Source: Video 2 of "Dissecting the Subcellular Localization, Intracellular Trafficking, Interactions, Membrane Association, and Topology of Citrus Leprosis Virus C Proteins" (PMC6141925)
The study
The authors express proteins of citrus leprosis virus C, one at a time or in pairs, in Nicotiana benthamiana leaves by infiltrating Agrobacterium. They use confocal microscopy and biochemistry to ask where each protein sits in the plant cell, what it binds and how it associates with membranes.

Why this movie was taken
It is a live recording of the putative viral movement protein (MP) expressed without any other viral protein or organelle marker. MP carries eGFP at its C-terminus, under the 35S promoter. Green is the MP:eGFP signal; it is the only channel and there is one panel. Leaf epidermal cells were imaged on a Leica SP8 confocal microscope; the paper's general imaging time is 72 h after infiltration. The methods give one frame every 10 s, about 50 frames per video (about 8 min), played at 8 frames per second. No clock is printed. Scale bar 10 µm.

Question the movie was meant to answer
How is the MP:eGFP signal arranged inside the cells, and what, if anything, happens to it over time?

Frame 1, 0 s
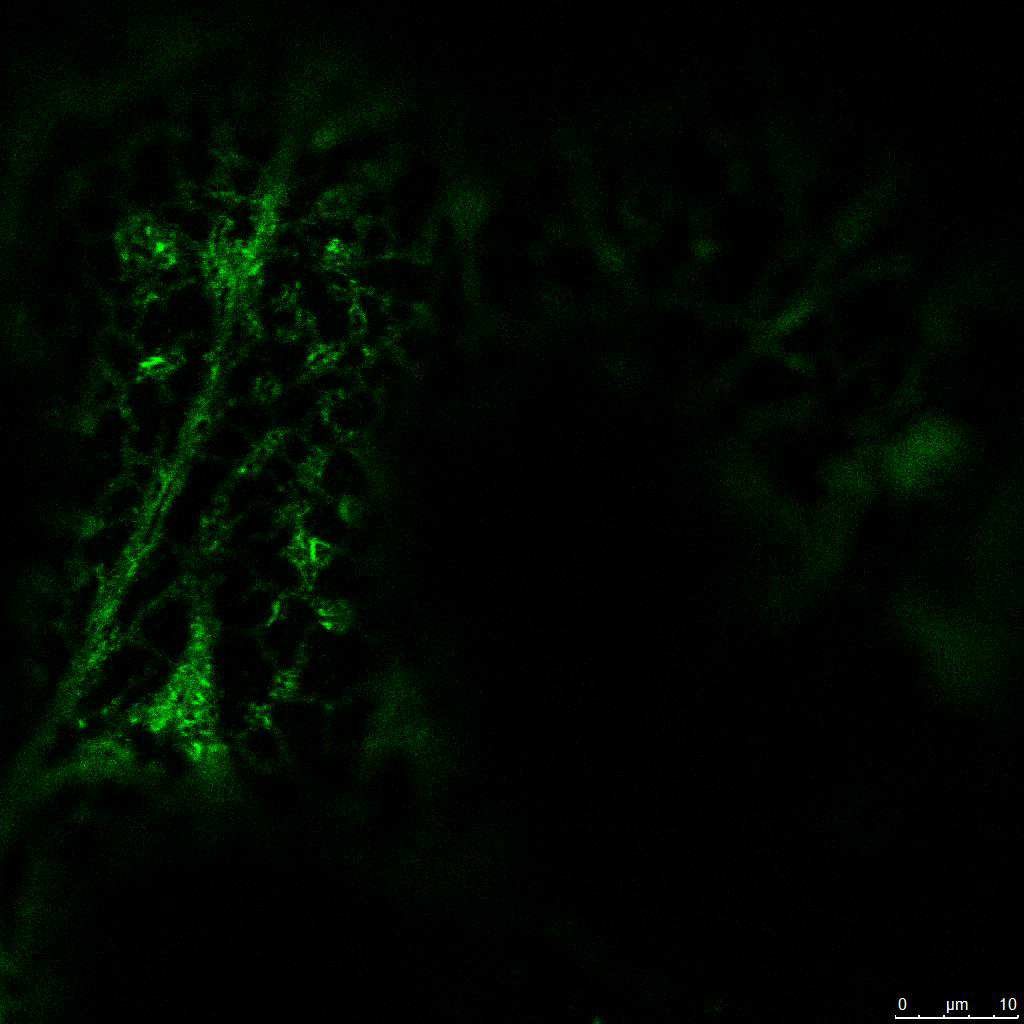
Each leaf epidermal cell is mostly vacuole, so its cytoplasm is squeezed into a thin cortical layer and strands. That layer holds the endoplasmic reticulum (ER), a network of tubules and small sheets continually reshaped along actin by myosin motors. Plant virus movement proteins help infection pass through plasmodesmata, the wall channels between cells, and many reach them by way of ER membranes and the cytoskeleton. Here MP:eGFP is made alone from the 35S promoter, so the movie asks where MP goes and whether it moves without other viral proteins.

At the start, MP is already abundant and confined to structures rather than spread evenly through the cytosol. It outlines a cortical mesh with openings a few micrometres wide, crossed by a thick, fibrous strand roughly 50 µm long. That pattern fits cortical ER joined to a bundled, probably actin-supported strand, although no organelle marker confirms it. MP is also concentrated in small bright knots and rings and in a dense patch near the strand's lower end, which could be ER sheets, stacked membrane or local MP accumulation. The weaker, blurred signal beyond the mesh probably lies out of focus, so it does not show that MP is scarce there. One frame cannot reveal movement.

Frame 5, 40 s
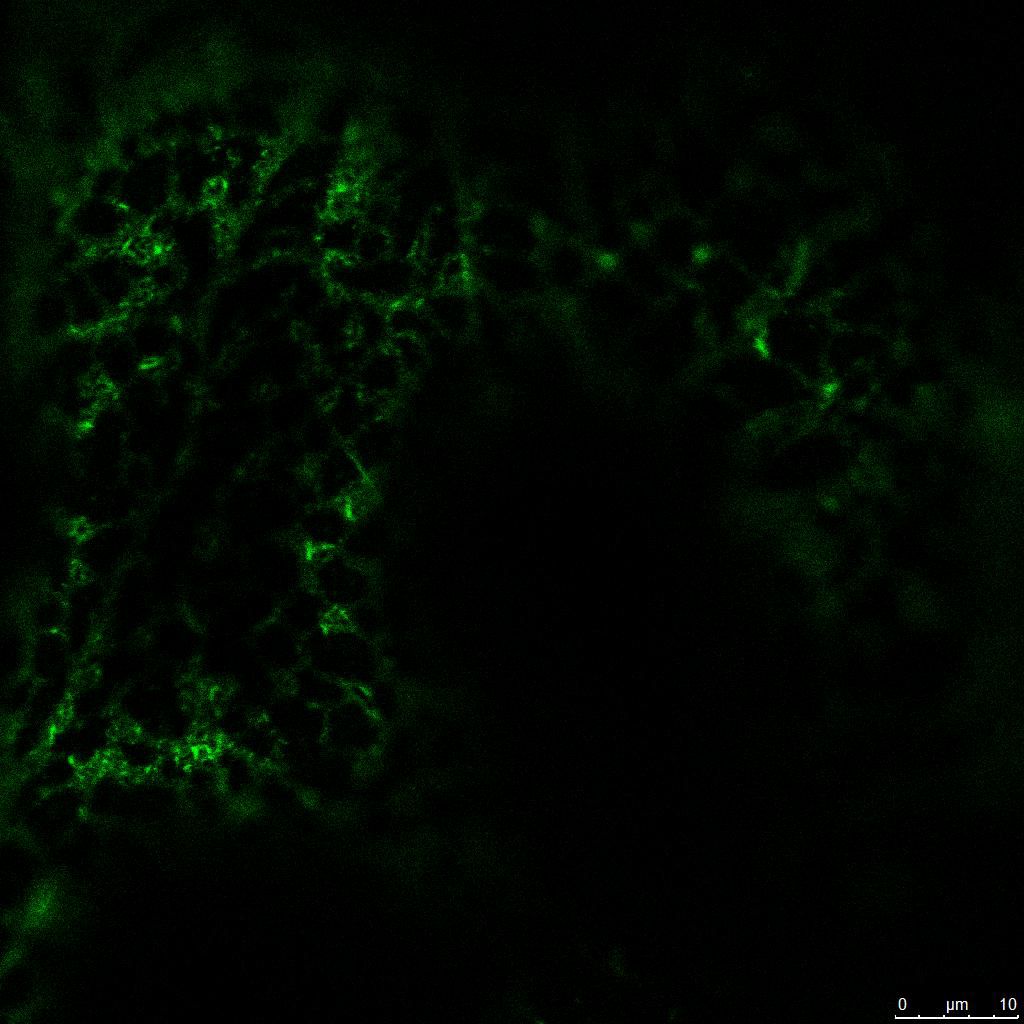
The cell is remodelling its MP-bearing cortical network within seconds, but not uniformly. By 10 s the thick strand has a gap midway along it. At 20 s the lower piece sends out a curved side arm, which is gone at 30 s, and by 40 s only a faint trace of the strand's middle remains. The dense patch meanwhile flattens into a band along the cell's lower edge. Several knots, including a short bright rod, barely move, so MP occupies both mobile and anchored membrane. Actomyosin-driven ER flow past sites tethered to the plasma membrane or wall would explain this, though nothing here tests actin or identifies those sites as plasmodesmata.

In the neighbouring region a broad, out-of-focus mass of MP, roughly 10 µm across, brightens by 10–20 s and has dispersed by 40 s, probably a packet of streaming cytoplasm below the optical section.

Mesh also fades across the left cell's middle, to about half its signal, while sharpening near its margins and in the neighbouring region, as expected if focus slipped beneath a domed surface. The strand's dimming therefore need not mean MP was lost, but its break and transient side arm are harder to explain by focus alone.

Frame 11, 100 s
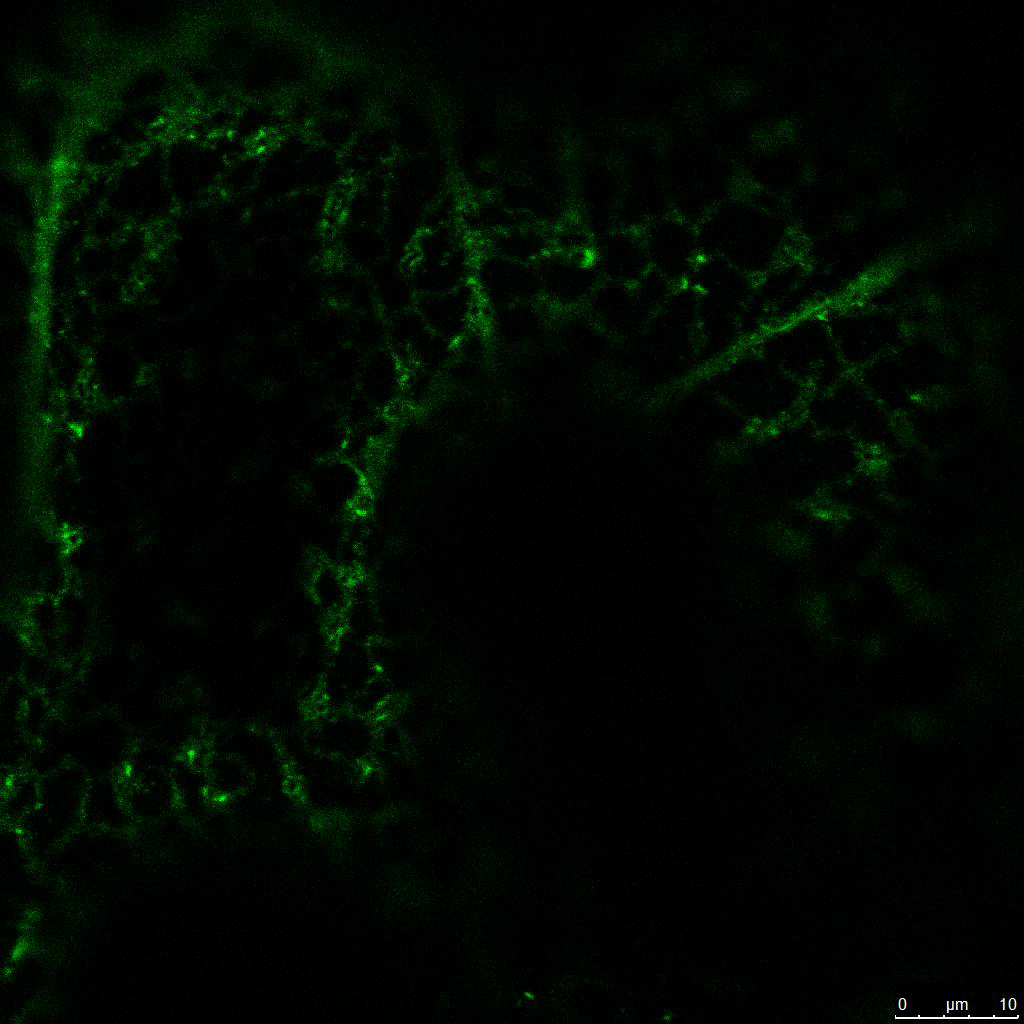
The MP-bearing network keeps remodelling around fixed points while the optical section probably sinks further into the domed cell. Mesh fades steadily across the left cell's middle, leaving MP in a thin rim around a dark interior that is probably vacuole, so this emptying is not evidence of MP loss. Along that cell's left margin a blurred bundle of MP brightens instead, another likely streaming track.

In the region to the right, MP gathers from about 60 s along a thick strand that had shown only as a faint blur since the start; its signal is about three times higher by 70 s. It is broad and split into fibres at 70 s, then straighter and about 25–30 µm long by 100 s. Focus may help reveal it, but its changing shape suggests ER being bundled or streaming, probably along actin. The dense lower band meanwhile separates into knots around open loops. One upper patch becomes a perforated oval by 70–90 s, like a fenestrated ER sheet, then narrows.

A small ring and a nearby spot on the left margin hold position throughout, strengthening the case for tethered sites. The bright rod fades in place, more likely leaving focus than moving.

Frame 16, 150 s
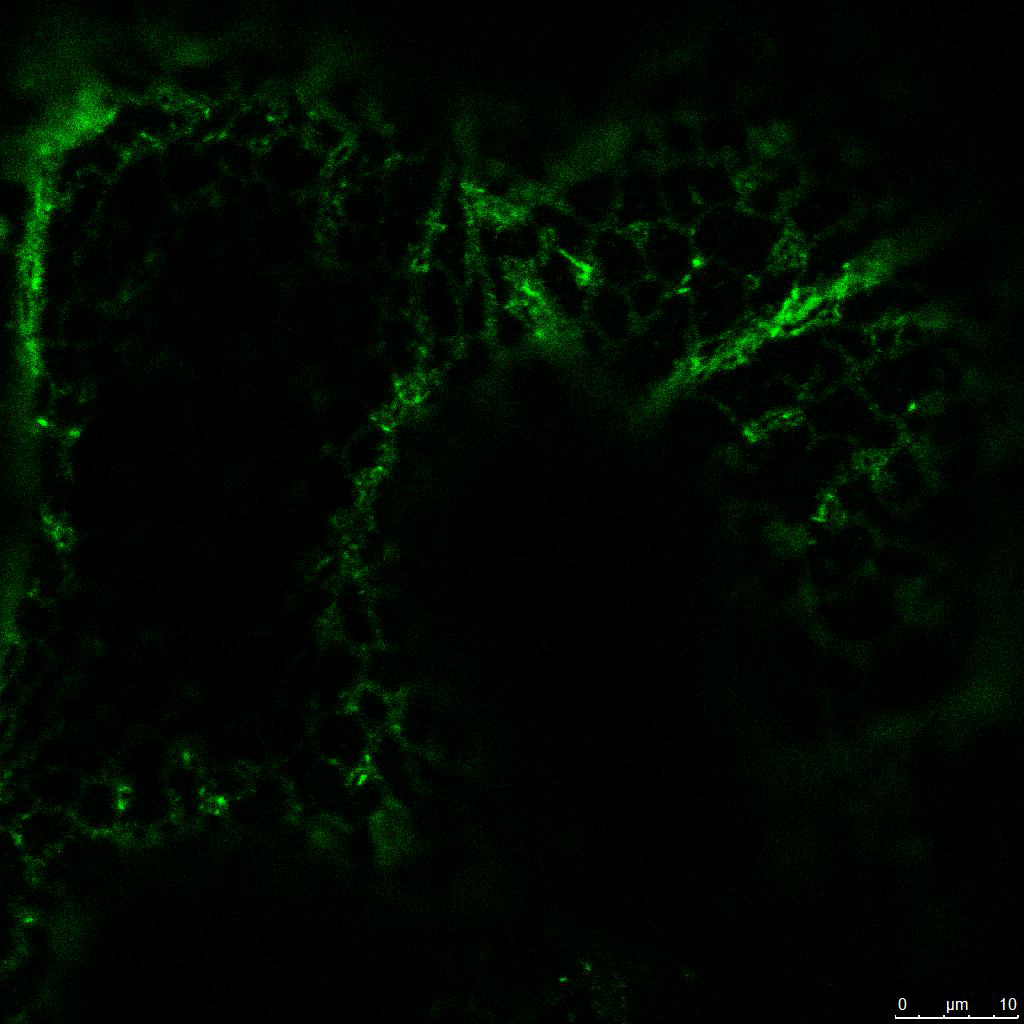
The cell keeps switching its MP-bearing network between bundled and open forms, while nearby knots hold their places. In the right-hand region, the thick strand persists but is rebuilt: fibrous at 110 s, drawn tight at 130 s, loosened at 140 s, then a bright braid by 150 s. Beside it, the margin strand splits into thin strands fanning from one point at 120 s. One arm thickens and at 130 s converges with the braid's base in a blurred junction, probably cytoplasm dipping out of the focal plane. Actin-guided streaming carrying ER would explain this, and the fraying suggests several parallel tracks.

An existing knot grows a straight tail, about 3 µm long, between 110 and 120 s and keeps it to 150 s, perhaps a tubule held under tension or MP aligned along a filament. Its neighbouring knot stays put while a small companion reorients, so tethered sites border mobile membrane. The left cell's right margin likewise tightens into a line by 130 s, then reopens into mesh, showing that bundling is reversible.

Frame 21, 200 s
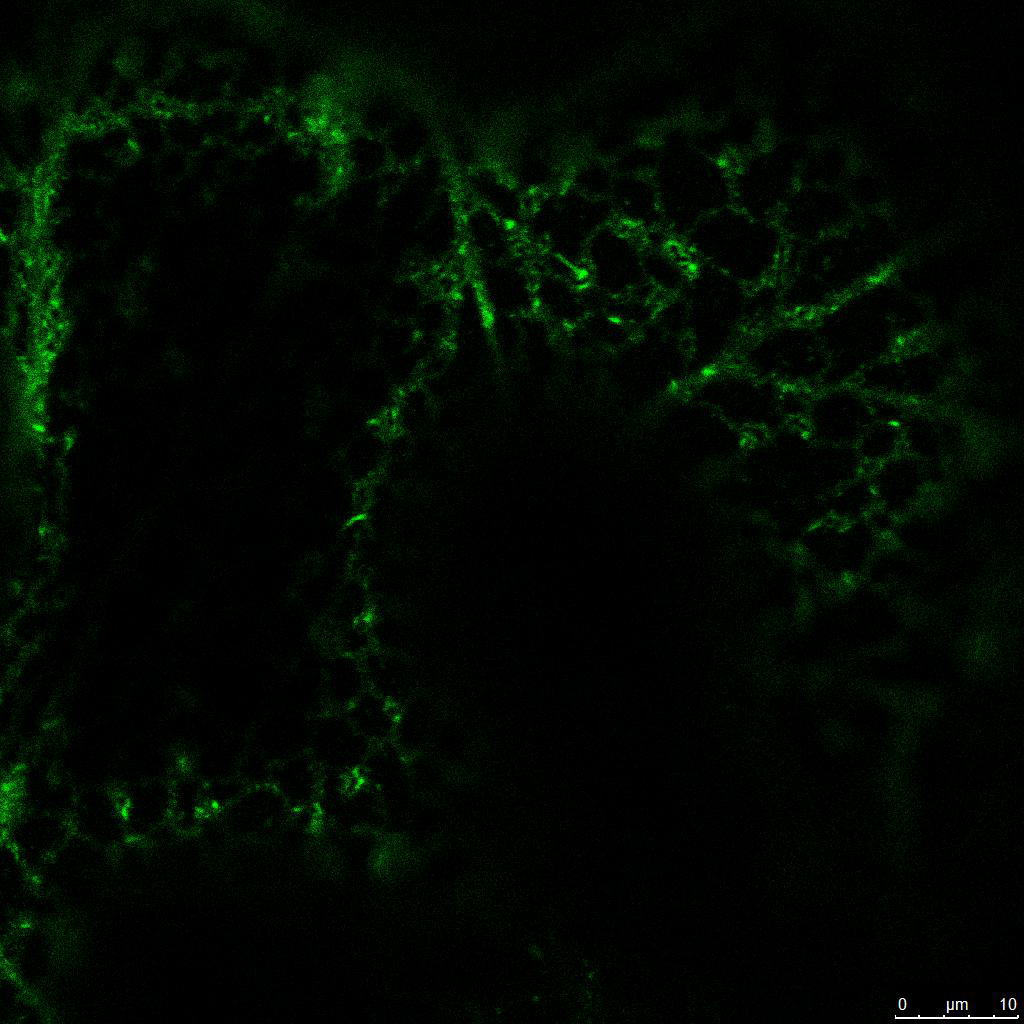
The cell's cytoplasmic strands act as changing tracks, with MP-bearing membrane passing along them while tethered knots stay put. The right-hand strand thins at 160 s and frays into parallel fibres by 180 s. At 190 s it carries a compact, spindle-shaped mass of MP, which is gone at 200 s as the strand forks into arms from a shared base. The mass was probably bunched ER carried by streaming, though 10 s sampling cannot tell transport from dispersal or a focus change. The bundle along the left cell's left margin is also at its brightest at 200 s, loosening there into fibres.

The blurred arm beside the margin strand dissolves into a loop, then open mesh, while the margin strand thickens and straightens. The tailed knot keeps its place and orientation throughout, so its tail has lasted about 80 s, favouring a stable, anchored structure over a passing tubule. Around its neighbour, mesh gathers into a perforated ribbon by 190 s, as if ER sheet were forming at a fixed site. MP shows no overall loss or shift toward the knots.

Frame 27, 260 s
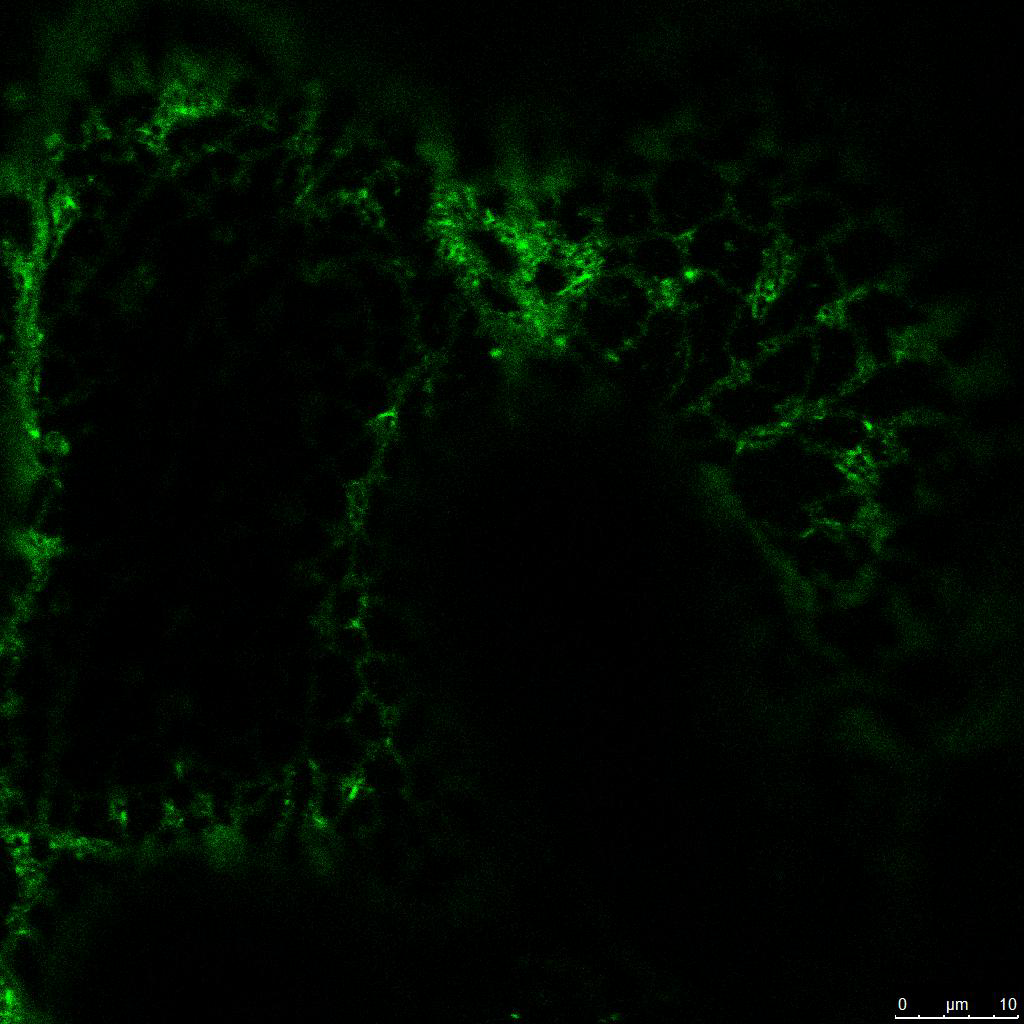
The right-hand region shifts from separate tracks to a dense gathering of MP-bearing membrane. Its forked strand is sharp at 210 s, then thins, and by 260 s its shared stalk is gone, leaving loose mesh. Near the margin, the open network thickens at 240 s, becomes a perforated mass around dark holes by 250 s, and closes into a patch about 14 µm across by 260 s. The blurred halo suggests thick cytoplasm, so streaming probably packed ER sheet and tubules there. Rising focus alone would not explain such local crowding, and fast new MP synthesis is unlikely.

The tailed knot corrects my reading of rigid anchoring: its tail has already tilted at 210 s, before the mass forms, and at 250 s it, or a rod replacing it, lies across its old orientation, so that site is movable. The neighbouring knot does not move: the perforated ribbon around it clears by 250 s and leaves it in its old place. Nearby, a ladder-like ribbon about 6 µm long sharpens, consistent with fenestrated ER. MP is being redistributed, with no sign of overall loss.

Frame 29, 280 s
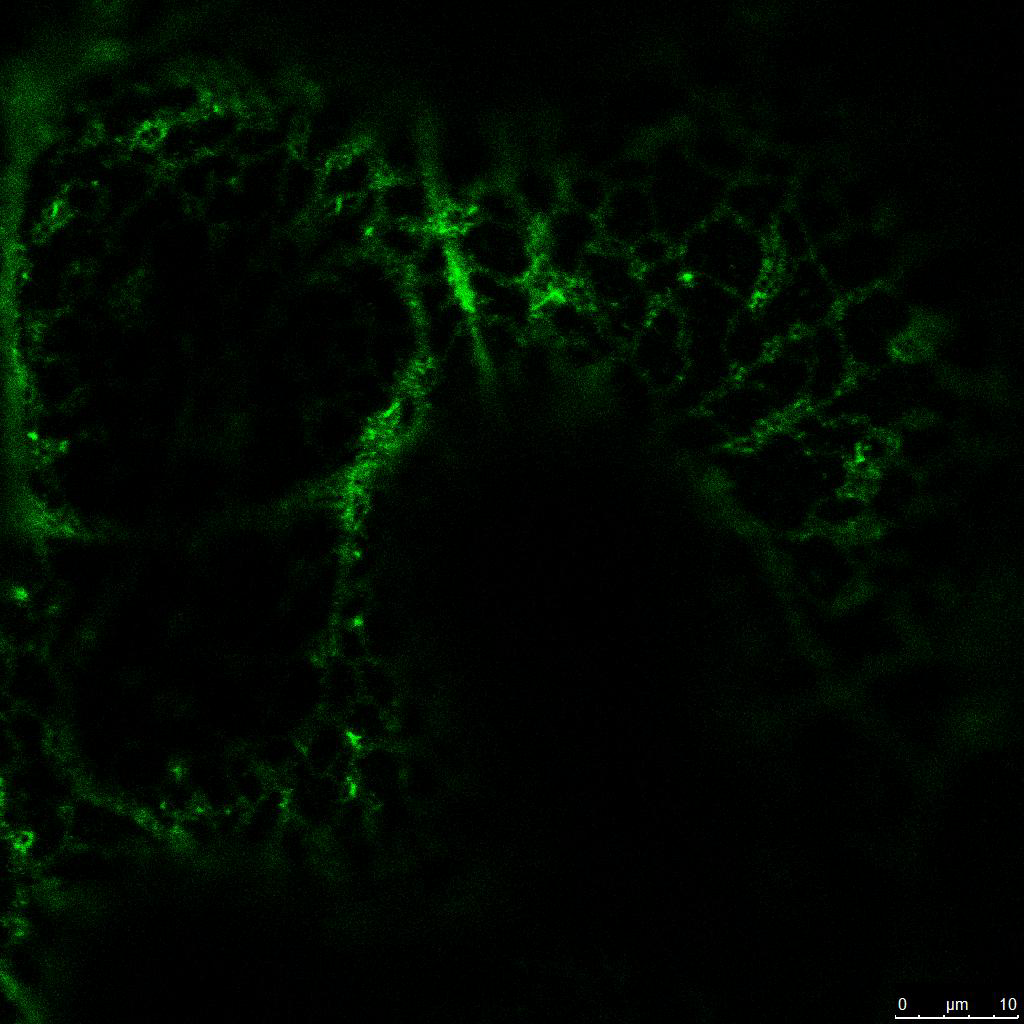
The crowded MP-bearing mass comes apart within 20 s, so it was a transient packing of membrane, probably ER, rather than a stable protein aggregate. At 270 s it separates around widening dark holes into a beaded strand and a compact clump. By 280 s the strand has tightened into a bright spindle about 6 µm long with a fine, blurred tail, while the clump has loosened into mesh around a small forked knot. Streaming along actin could pull membrane out of such a pile and bundle it, though actin is not labelled.

The left cell's right margin straightens at 270 s, then swells by 280 s into a fibrous band about 15 µm long. A faint strand now spans that cell to meet it, probably cytoplasm crossing the vacuole, perhaps revealed by focus. The band could be fed along the margin or this strand; transfer from the mass is not shown. The nearby ladder-like ribbon and bright knot barely move, so remodelling remains local.

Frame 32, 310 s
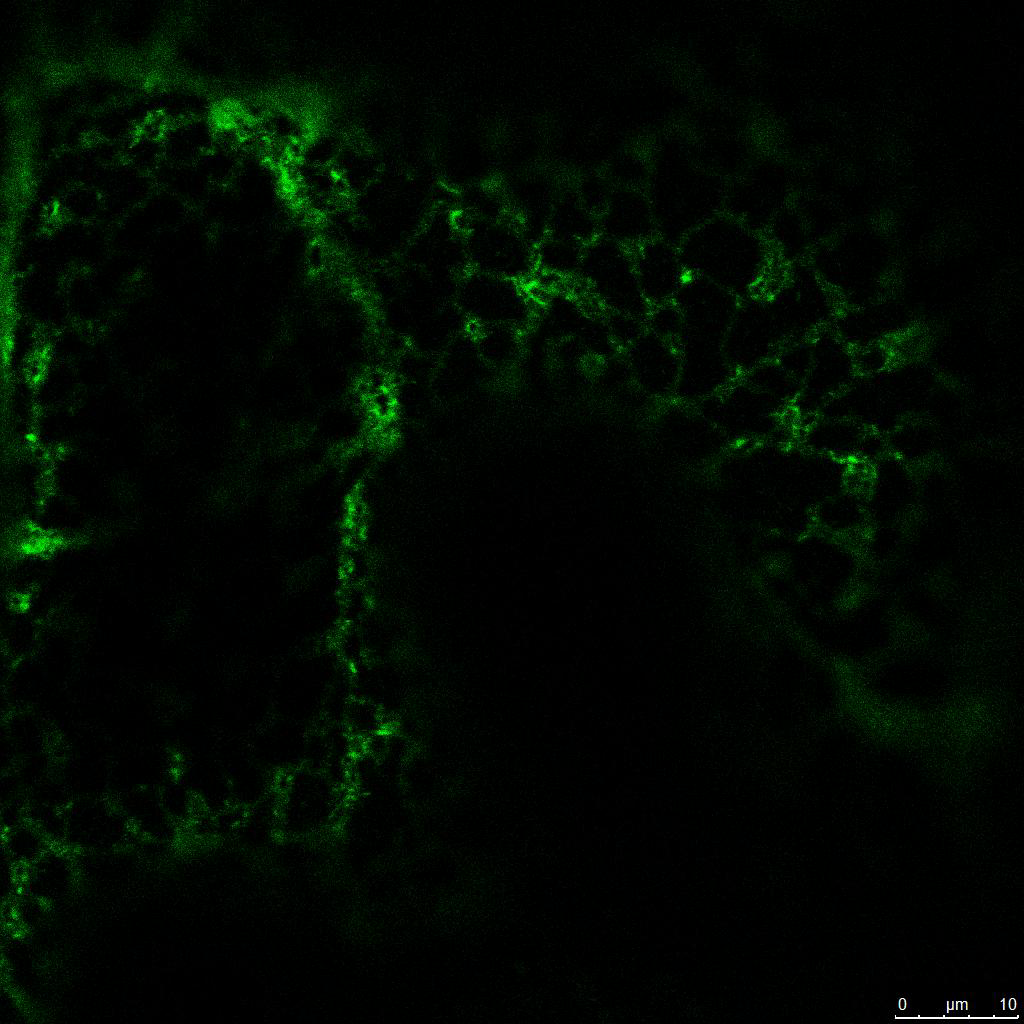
The left cell is moving MP-bearing membrane along its margin, in bouts of packing and release. Its right-margin band is densest at 290 s, then loosens. At 300 s a compact clump appears higher up, and by 310 s a perforated mass about 12 µm long curves along the cell's upper edge, while a ring-like knot remains where the band was thickest. If the clump became that mass, it moved roughly 0.9 µm/s, plausible for actomyosin streaming, but 10 s sampling cannot establish identity. The strand spanning the cell fades as short branches splay from the band, so it was a temporary track or left focus.

Next door, the bright spindle becomes a thin line by 300 s, then vanishes into open mesh, leaving small hooked fragments. Its timing beside the new clump does not show transfer between cells. The bright knot in that mesh and the spot and short rod near the left margin persist, again pairing mobile membrane with probably tethered sites.

